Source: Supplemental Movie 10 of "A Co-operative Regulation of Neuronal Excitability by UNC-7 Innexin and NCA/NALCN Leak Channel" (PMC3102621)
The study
The authors use C. elegans mutants to ask how UNC-7, a gap junction protein (innexin), and the NCA cation leak channel together affect neuronal activity, and whether UNC-7 needs to form gap junctions to do so. They record from muscles, stain UNC-7, test drug sensitivity and film locomotion.

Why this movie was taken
It belongs to a set of locomotion movies of different genotypes. The animal is an nca(lf); unc-7(e5) triple mutant, lacking NCA-1, NCA-2 and UNC-7 function, that carries a transgene expressing C191A UNC-7 in all neurons. In C191A the second extracellular cysteine is changed to alanine, which is predicted to prevent gap junction formation. Both nca(lf) and unc-7 mutants were already known to move abnormally. One worm is seen in a single panel under transmitted light on a plate; no fluorescent marker is shown. No clock or scale bar is visible, and the frame interval is not stated.

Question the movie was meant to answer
How does a triple mutant expressing C191A UNC-7 in its neurons move, and what postures does its body take over time?

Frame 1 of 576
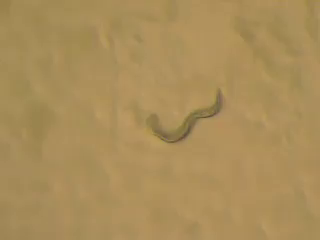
A *C. elegans* worm crawls by bending its body in alternating dorsal and ventral curves. Cholinergic motor neurons contract the body-wall muscle on one side while GABAergic motor neurons relax the opposite side, and premotor interneurons set forward or backward drive through chemical synapses and gap junctions. UNC-7 contributes to that electrical coupling, while NCA channels pass a depolarizing cation leak that helps keep neurons excitable. In earlier work, nca(lf) worms "faint", suddenly halting with a straightened posture (PMC5638609), and unc-7 worms kink instead of propagating smooth waves (PMC2694797). The two defects need not add up: blocking gap junctions has been reported to correct freezing in worms lacking the NCA leak (cited in PMC9049526), so losing UNC-7 may ease the nca(lf) defect. This animal lacks both, but its neurons express C191A UNC-7, predicted not to form gap junctions. If C191A restores UNC-7 activity, halting could therefore return; if it does not, the worm should move like the triple mutant. Smooth crawling alone is not the sign of a working transgene.

At the start, the worm holds alternating bends: a deep curve behind its blunter end, a shallower opposite curve at mid-body, and another turn toward the tapered end, probably the tail. Its muscles are thus contracted, or were last set, in an alternating pattern, and the body is not straight. A single posture cannot show whether this wave is travelling or frozen, so propagation and pausing are what to watch.

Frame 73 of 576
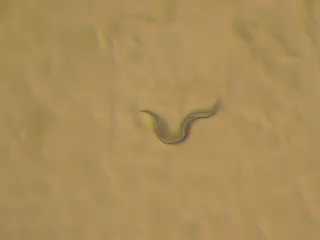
The worm's motor circuit is active and can switch bending sides, so the animal is not fully paralysed. The end next to the deep curve first curls further inward, deepening the existing bend, then unrolls and swings over to the opposite side, adding a new counter-bend. This probably means that muscle on the previously contracted side relaxes as the opposing side is driven. The deep bend now lies further from this end, while the far end has drawn in slightly along the body's path. Together these suggest a slow wave starting at the active end and a small slide in that direction, with the rest of the body largely keeping its bends.

The active end, called blunter earlier, now looks finely pointed, but its outline is poorly resolved. Independent curling and leading the slide both favour a head, since separate motor neurons control head muscles, so this is more likely a short forward movement than a reversal. One switch of sides says little about what C191A UNC-7 does.

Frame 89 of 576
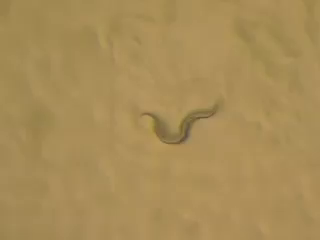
The worm has nearly stalled: the wave has not moved on along the body, and only the pointed end that switched sides earlier is still bending. Its tip hooks a little further over, deepening the new counter-bend, while the deep mid-body bend and the opposite bend toward the far end keep their shape and place. Some motor drive therefore still reaches muscle near this end, but it is not recruiting the next segments into a travelling wave. The rest of the body stays curved, either because its muscles hold low, steady tone or because friction with the agar keeps the last posture.

In earlier work, nca(lf) worms halt too, but typically with a straightened front (PMC5638609), whereas this body stays bent. The pause could mean that C191A UNC-7 brings nca(lf)-like halting back, or that it leaves the triple mutant's own poor movement unchanged; wild-type worms also pause and this interval is short. The brief dimming and slight shift of worm and plate together are not crawling, and no escape response follows. Local tip flexing suits a head.

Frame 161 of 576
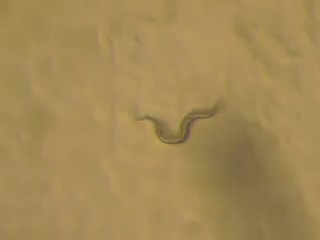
The worm's body wave stays stalled, and only the pointed end is still moving. Muscle there soon relaxes its hook, or the opposing muscle pulls it out. The tip then swings outward into a shallow line and makes only small adjustments, while the mid-body bend and the curve toward the far end stay in place. Some neurons therefore still drive local muscle, but their activity does not spread into a body wave. The longer halt resembles the arrests of nca(lf) worms, probably because premotor or motor neurons stay too weakly excited without the leak current. It does not show that C191A UNC-7 fails, since restoring UNC-7 activity could itself bring such halts back. Ordinary quiescence is also possible.

Flexing limited to one end favours a head, since separate motor neurons in the nerve ring control head muscles, although its outline still looks fine. A blurred dark object now looms beside the far end, probably a pick held above the focal plane. No contact or escape is visible, so any response to touch is still untested.

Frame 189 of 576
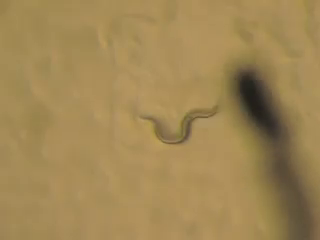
The worm stays halted, so the stall continues while a pick is lowered toward it. Its mid-body bend and the opposite curve keep their shape and place, and the pointed end straightens only very slightly, so even the local drive seen there earlier has nearly ceased. Muscles are either holding a low, steady tone or resting passively in the last posture.

The pick sharpens as it descends, and its outline passes against the worm's far end before moving off. The worm neither recoils nor begins a wave. This is not yet evidence of touch insensitivity: the pick is still blurred, so probably above the agar, and the far end is not visibly pushed. In other work, gentle touch excites mechanosensory neurons that act through command interneurons to drive movement away from the touched end. A clear touch would therefore test whether strong sensory input can restart a motor circuit that is not sustaining movement on its own, and which direction the worm takes could help settle head and tail.

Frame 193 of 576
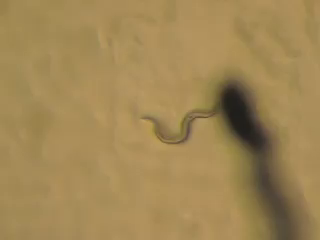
The worm is still stalled as the pick closes in on its far end, and no movement away has begun. The deep mid-body bend and the opposite curve beside it stay in place, and the pointed end shifts only marginally, too little to count as renewed bending. Its motor neurons are therefore still not driving a travelling wave, although muscle tone or friction keeps the body curved.

The pick now overlaps the tip of the far end and hides it, but the visible body next to it is not clearly pushed or bent. Contact may just be starting, or the still-blurred pick may be hanging above the worm. Even if it has touched, the interval is only a few frames, so a missing response says little about touch neurons or about how well C191A UNC-7 supports the circuit. The next test is whether the body starts a wave, and in which direction.

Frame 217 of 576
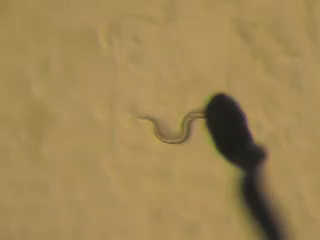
The worm remains stalled with the pick almost down on its far end, and no escape wave has started. The deep mid-body bend and its neighbouring opposite curve keep their shape and place, and the free pointed tip reaches out only very slightly, too little to show renewed motor drive. The motor circuit is therefore still not producing a travelling wave.

The pick is now much sharper, so it is close to the worm's plane, and it hides more of the far end because the pick has moved over it, not because the worm has crept beneath. Contact is more likely than before, yet the visible body is neither pushed nor buckled, so touch is still unproven. If the pick is touching, either the mechanosensory input is weak or its drive is not yet reaching motor neurons strongly enough to restart crawling. UNC-7 could matter at either step: in touch receptor neurons, a UNC-7 lacking all four of these cysteines, which include C191, restores touch responses as a hemichannel (PMC7010410). If the pick is still just above, the worm has simply not yet been stimulated.

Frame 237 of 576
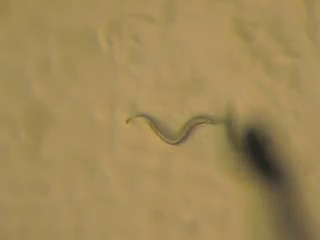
The worm's stalled motor circuit begins to respond as the pick works over its far end. A fresh mark in the agar beside that end shows that the pick reached the surface, making contact likely. The first change comes while the pick is still down: the side of the deep mid-body bend facing the free end starts to open and the free tip tilts into line with it, as the pick shifts over the rear. As the pick lifts and the rear reappears, the deep bend has opened into a shallower curve, and the free tip reaches farther from the touched end, then hooks over into a new bend.

The continued tip bending as the pick withdraws suggests renewed muscle drive, probably from touch input reaching motor neurons through command interneurons. The early unbending could be partly passive, from the agar being pressed and released. The circuit can therefore probably be recruited without UNC-7 gap junctions, if C191A behaves as predicted, but that does not show a transgene effect. Poking the tail is the standard way to evoke forward movement in fainting tests (PMC5638609), so movement led by the free end is probably forward escape, though a full travelling wave is not yet established.

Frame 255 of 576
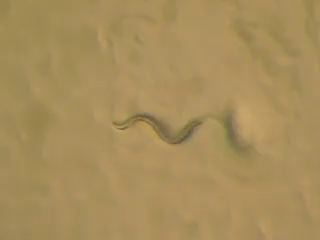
The worm is now crawling away from the touched end, so its motor circuit has gone from local tip bending to a travelling wave. The free end leads, first extending and then turning to the opposite side to add a new bend, while the far end draws away from the pick's mark by about a tenth of a body length and leaves what is probably a faint track. The existing bends stay almost fixed on the agar as the body slides through them, so each contraction is passing backward along the body.

Movement continues after the pick has gone, so release of the agar cannot explain it. Touch input has probably engaged command interneurons and their motor neurons. The leading end now looks blunter and the trailing end tapers to a point, which makes this very probably forward escape, head first. C191A UNC-7 is compatible with coordinated propagation, but nca(lf) worms also move briefly when poked before halting (PMC5638609), so how long the movement lasts is the more telling measure.

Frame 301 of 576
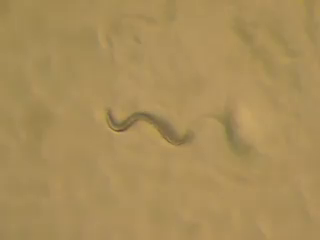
The worm keeps crawling away from the touched end, but its motor drive seems to be running down. At first the leading end extends, then swings to the same side it was turning toward, deepening its new bend. The trailing end meanwhile draws farther along the faint track from the pick's mark. The older bends stay nearly fixed on the agar as the body slides through them, so the wave still propagates with alternating muscle contraction. The slide slows steadily, and later the leading tip barely advances and the trailing end only creeps, leaving a gain of about a seventh of a body length.

The touch-evoked drive is probably fading in command interneurons or motor neurons, fitting circuits that can be recruited but do not sustain activity without NCA leak current. Such fading after touch is what nca(lf) worms show. It may mean that C191A UNC-7 has brought the nca(lf) pattern back, or only that it does not compensate for the lost leak; a normal pause remains possible. The leading end briefly looks slender and the trailing end blunt, but blur at both ends makes this weak evidence against a head-first escape.

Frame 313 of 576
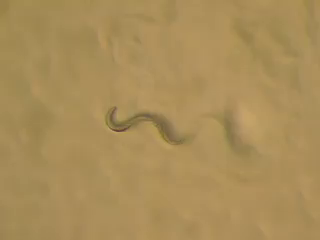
The worm's motor drive strengthens at its leading end but hardly speeds its crawling. The tip first barely turns, then curls inward toward the mid-body, deepening the bend on the side it was already turning toward. The trailing end draws in by only a few hundredths of a body length, as slowly as before, while the older bends stay almost fixed on the agar. Muscle contraction is therefore still passing weakly backward along the body, but most of the new activity is bending near the tip.

The trailing end now appears thin and tapered and the leading end rounded, though this frame is also sharper, which supports head-first forward escape. With the pick long gone, some touch-evoked drive probably outlasts the stimulus in command interneurons and motor neurons. Head muscle, with its own motor neurons, now responds more than the body, so drive to the body may still be fading. The gain is too small to show sustained crawling or any effect of C191A UNC-7.

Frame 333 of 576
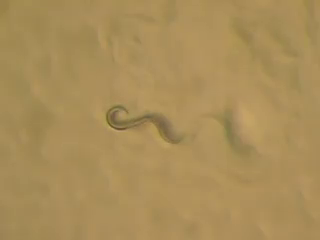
The worm's motor drive is now concentrated at its leading end, which curls from an open hook into an almost closed loop, while the body gains almost no ground. Muscle on the inner side of this bend keeps shortening without a switch to the opposite side, so the bend deepens instead of being followed by the counter-bend that would carry the worm on. The stretch behind the loop straightens and the neighbouring crest shifts slightly toward the trailing end, suggesting weak propagation, and the rearmost part draws in only slightly.

Alternation between opposing motor neurons is probably failing or delayed locally. That would fit circuits lacking NCA leak current and normal UNC-7 coupling, though a deep head turn also occurs in wild-type worms, so it says little about C191A.

The curled tip looks whip-thin and the trailing end thicker, but the tip is seen edge-on in a tight curl. Movement away from a touch at the far end, led by this end, still favours a head.

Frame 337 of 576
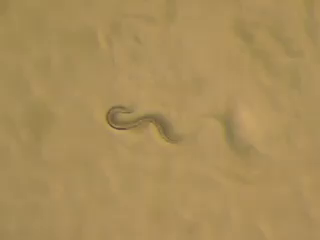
The worm begins to release the deep bend at its leading end. The tip stops curling inward and swings outward, opening the almost closed loop into a hook whose last stretch runs nearly straight back alongside the body. Muscle on the inner side of the bend is probably relaxing near the tip, or the opposing muscle is starting to pull, as expected if motor drive is switching sides. Passive recoil of the bent cuticle could also contribute.

The loop's outer curve, the neighbouring crest and the trailing end hardly move, so this is local unbending without a gain in ground. Most of the opening appears just as the image sharpens, so its speed is unreliable. My suggestion that alternation was failing now looks too strong; it may only be delayed. A counter-bend that spreads along the body would show that the circuit, with C191A UNC-7, can continue the wave.

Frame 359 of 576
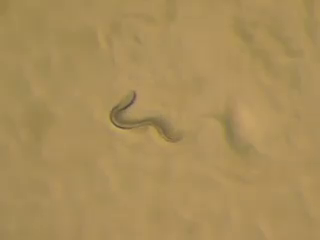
The worm's motor drive has now switched sides at its leading end, so alternation was delayed rather than lost. The tip swings outward from the hook, mostly early in the interval, then curves the opposite way into a clear counter-bend that it largely holds. Simple recoil would straighten the body but not bend it past straight, so muscle on the formerly relaxed side is probably now being driven while the inner side is inhibited.

The deep bend behind it opens, and the mid-body crest becomes shallower, so the change reaches beyond the tip. The trailing end, however, does not draw in along its track and only curls slightly. The worm has therefore reoriented its head without clearly gaining ground.

Neurons with C191A UNC-7 can still alternate, but the weak spread fits poor coupling of this bend to thrust, probably through insufficient motor neuron excitation without the NCA leak. A normal pause after a turn remains possible.

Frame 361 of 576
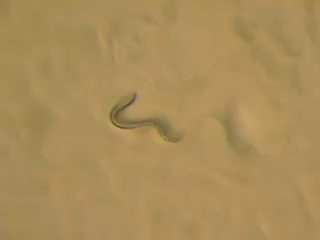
The worm holds its new posture, with no further advance of the wave that could be told apart from frame-to-frame flicker. The leading tip keeps its counter-bend, perhaps very slightly shallower. The deep bend behind it, the mid-body crest and the curled trailing end stay in place, and the body does not draw farther along its track.

Only two frames have passed, so this says little about whether the motor circuit is stalling again. Muscle on the newly contracted side is probably still holding tone, or friction with the agar is keeping the shape. Image sharpness also changes slightly, so the small tip shift is not evidence of relaxation or of another switch of sides. Whether neurons with C191A UNC-7 can pass the counter-bend along the body, and so turn it into thrust, remains untested.

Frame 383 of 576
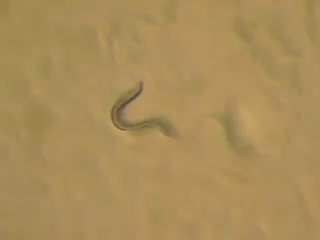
The worm regains thrust, so the pause after its turn was not a lasting stall. Its trailing curl unbends first while the leading tip barely moves; then the tip reaches outward, fastest at the end of the interval, and the trailing end draws in slightly. The deep bend and the crest behind it stay almost fixed on the agar as the body slides through them, so these contractions are passing rearward along the body. Muscle that formed the trailing curl has probably relaxed as the wave runs off that end.

The counter-bend remains close to the advancing tip, so it has not clearly spread into the segments behind. The present thrust therefore probably comes from older bends still being propagated, and my reading of poor coupling between bending and thrust was too strong. Neurons with C191A UNC-7 can resume coordinated propagation well after touch, but the gain is still a small fraction of a body length, and without a control it cannot be credited to the transgene.

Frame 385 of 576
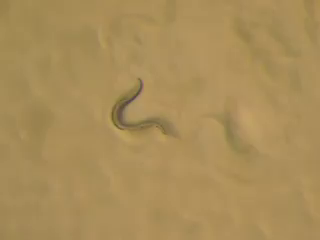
The worm's leading end keeps bending into its counter-bend: the tip reaches slightly farther out and hooks over to the side it was already turning toward. Motor neurons are probably still exciting muscle on the inner side of this bend while the opposite muscle is inhibited, so the drive that returned in the last interval has not stopped. The deep bend, the crest behind it and the trailing end hardly move, so this brief step is mainly local bending with little thrust. Whether the counter-bend will pass into the segments behind is still unresolved.

The image also sharpens, which exaggerates the tip's apparent extension but would not by itself turn its end to the side. The hooked tip looks finely tapered, but it is strongly turned and the trailing end is too blurred to compare, so this does not overturn the head-first reading. Two frames add little about how well C191A UNC-7 sustains the circuit.

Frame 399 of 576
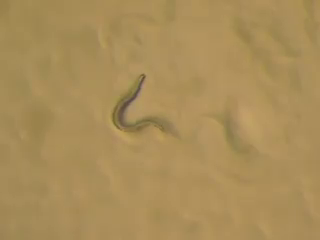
The worm releases the counter-bend at its leading end and then stalls again. The tip swings out of its hook within the first few frames, reaches slightly farther, and then holds nearly straight. Muscle on the inner side of that bend has probably relaxed, or the opposing muscle has pulled it out. Because the tip stops near straight rather than curving the other way, passive recoil could account for part of this.

The deep bend, the crest behind it and the trailing end barely move, so the counter-bend fades largely where it formed instead of passing rearward as thrust. That supports local motor drive failing to recruit the segments behind. A halt with a straightened front resembles the fainting of nca(lf) worms (PMC5638609), though here the rest of the body stays strongly bent, and exploratory head flexing or a normal pause remains possible. Whether C191A UNC-7 promotes or merely fails to prevent such halts cannot be told.

The leading tip now looks blunt with a pale core, while the trailing end tapers to a point. This is the clearest evidence so far that the worm is moving head first.

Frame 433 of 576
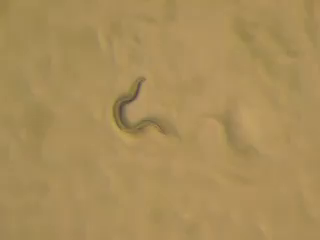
The worm's motor circuit is again active near its head, deepening bends there without producing much thrust. Early on, the tip draws back a little while the segment behind it folds more sharply, so the shallow counter-bend becomes a distinct kink next to the rounder deep bend. The worm then nearly holds until the tip hooks toward the side of the deep bend. Opposing muscles in neighbouring segments are therefore probably contracting in alternation. My note that the counter-bend faded at the tip was premature: it may have passed a short way rearward, though a second bend forming there is also possible.

The crest hardly moves and the rear body, if anything, creeps forward, so the tip's retreat reflects body folding rather than reversal. The pale, pointed outline behind the rear is probably partly a groove in the agar, which hides how far the tail has moved. Neurons with C191A UNC-7 still support alternating local bends, but motor drive may be too weak or poorly timed farther back to move the body. The late tip hook is also typical of a head.

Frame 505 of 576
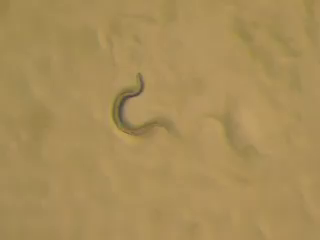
The worm's motor circuit switches bending sides again at the head, and this time a later change appears far behind it. After holding its hook at first, the tip straightens and swings past straight toward the opposite side, enlarging the kink behind it into a smooth, deep counter-bend. Muscle on the newly bent side is therefore probably being driven while the opposing muscle is relaxed. The bend then holds, and only the tip eases outward by the end.

As the counter-bend holds, the rear crest flattens and shifts toward the trailing end, lengthening the arc of the deep bend. Rear muscle is thus changing tone too, probably as a weak rearward wave, although relaxation could look similar. The rear body creeps forward within its pale groove, but by well under a tenth of a body length, so this activity yields little thrust.

Neurons with C191A UNC-7 still support slow alternation long after touch, but not clearly sustained crawling. The repeated side-to-side tip flexing is head behaviour that continues while the body hardly moves.

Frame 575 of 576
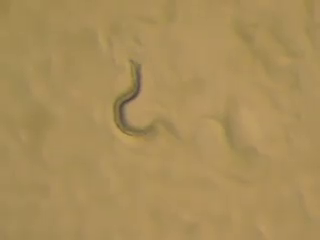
The worm crawls forward again, sliding a short way through its own curves, then slows while its head keeps flexing. Early on, the tip extends and hooks over, while the counter-bend behind it stays nearly fixed on the agar and so comes to lie farther back along the body. Alternating muscle contraction is therefore passing rearward and giving thrust. The tail draws in by about a tenth of a body length in one short bout, then stops. Later the tip swings back and ends in a slight new hook, with little further gain. This repeated flexing, independent of the body, fits a head.

The dark rear body now ends nearer the deep bend. By itself it spans the worm's full length, so the pale outline persisting behind it is an empty groove, and earlier small advances of the tail were partly hidden by it.

Overall, the worm stays curved and pauses often, yet restarts slowly. C191A UNC-7 is compatible with alternation and brief propagation. The pauses cannot be read as failure of the transgene, because halting is what nca(lf) worms do and restored UNC-7 activity could bring it back.

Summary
*C. elegans* crawls when motor neurons contract muscle on one side of the body, relax the other, and pass this pattern from head to tail. From frames 1 to 193 the worm stayed mostly in place: the head switched bending side, but the deep mid-body bend did not travel. A pick reached the opposite end; the bends began to open while it was still down and were shallow by about frame 237. By frame 313 the worm had slid about a third of a body length away through nearly fixed curves, so a travelling wave had formed, but the slide slowed steadily. It then turned deeply (333), released the turn and switched sides (359), and advanced in short bouts between pauses. By frame 575 the dark body alone matches its earlier length, so the pale outline behind it is an empty groove; in all, the tail moved roughly two thirds of a body length after touch. The leading end is very probably the head: it flexes alone, leads the escape, and looks blunt with a pale core when sharp, while the far end tapers to a point. Frame numbers are the only time measure.

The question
Partly answered. This worm moves slowly and intermittently, and its body stays curved. It halts with local head flexing (1–193), propagates bends after probable tail touch (237–313), turns deeply (333–359), and resumes short advances (383–575). It is neither paralysed nor straight, although fainting nca(lf) worms typically straighten (PMC5638609).

The movie alone cannot show what C191A UNC-7 contributes. Better crawling is not the right measure of rescue: blocking gap junctions is reported to correct freezing in worms lacking the NCA leak (cited in PMC9049526), so losing UNC-7 may ease nca(lf) defects and restoring it may bring halting back. The companion films, one worm each, lean that way without settling it. After a similar poke, the nca(lf) worm and the triple mutant with wild-type UNC-7 both advance and then slow or stop, whereas the triple mutant without a transgene keeps bending long after the pick leaves. The C191A worm's slowing slide resembles the first two, but its later bouts do not, and the worm with cysteine-less UNC-7 stays active after its poke. Many animals with known timing are needed.

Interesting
1. The head flexes while the body stays still (73–161, 399–433). Head motor circuits may remain active when body motor neurons are not recruited. The separation is fairly clear, the cause uncertain. Calcium imaging of head and body motor neurons during halts would test it.

2. Movement continues long after the pick leaves (255–313, then 383–575). Touch may switch the circuit into a lasting active state, but contact is only inferred and later bouts could be spontaneous; confidence is moderate for the first bout and low for later ones. UNC-7 hemichannels also act in touch neurons, where cysteine-less UNC-7 restores touch responses (PMC7010410), so C191A could affect sensing as well as motor drive. Calibrated touch, mock approaches and optogenetic touch-neuron activation, each repeated, would separate these.

3. The halted body keeps its bends (89–217). Muscles may hold tone, or friction may preserve a passive shape; I cannot tell which. Muscle calcium imaging during halts, and silencing motor neurons to see whether the bends relax, would distinguish them.

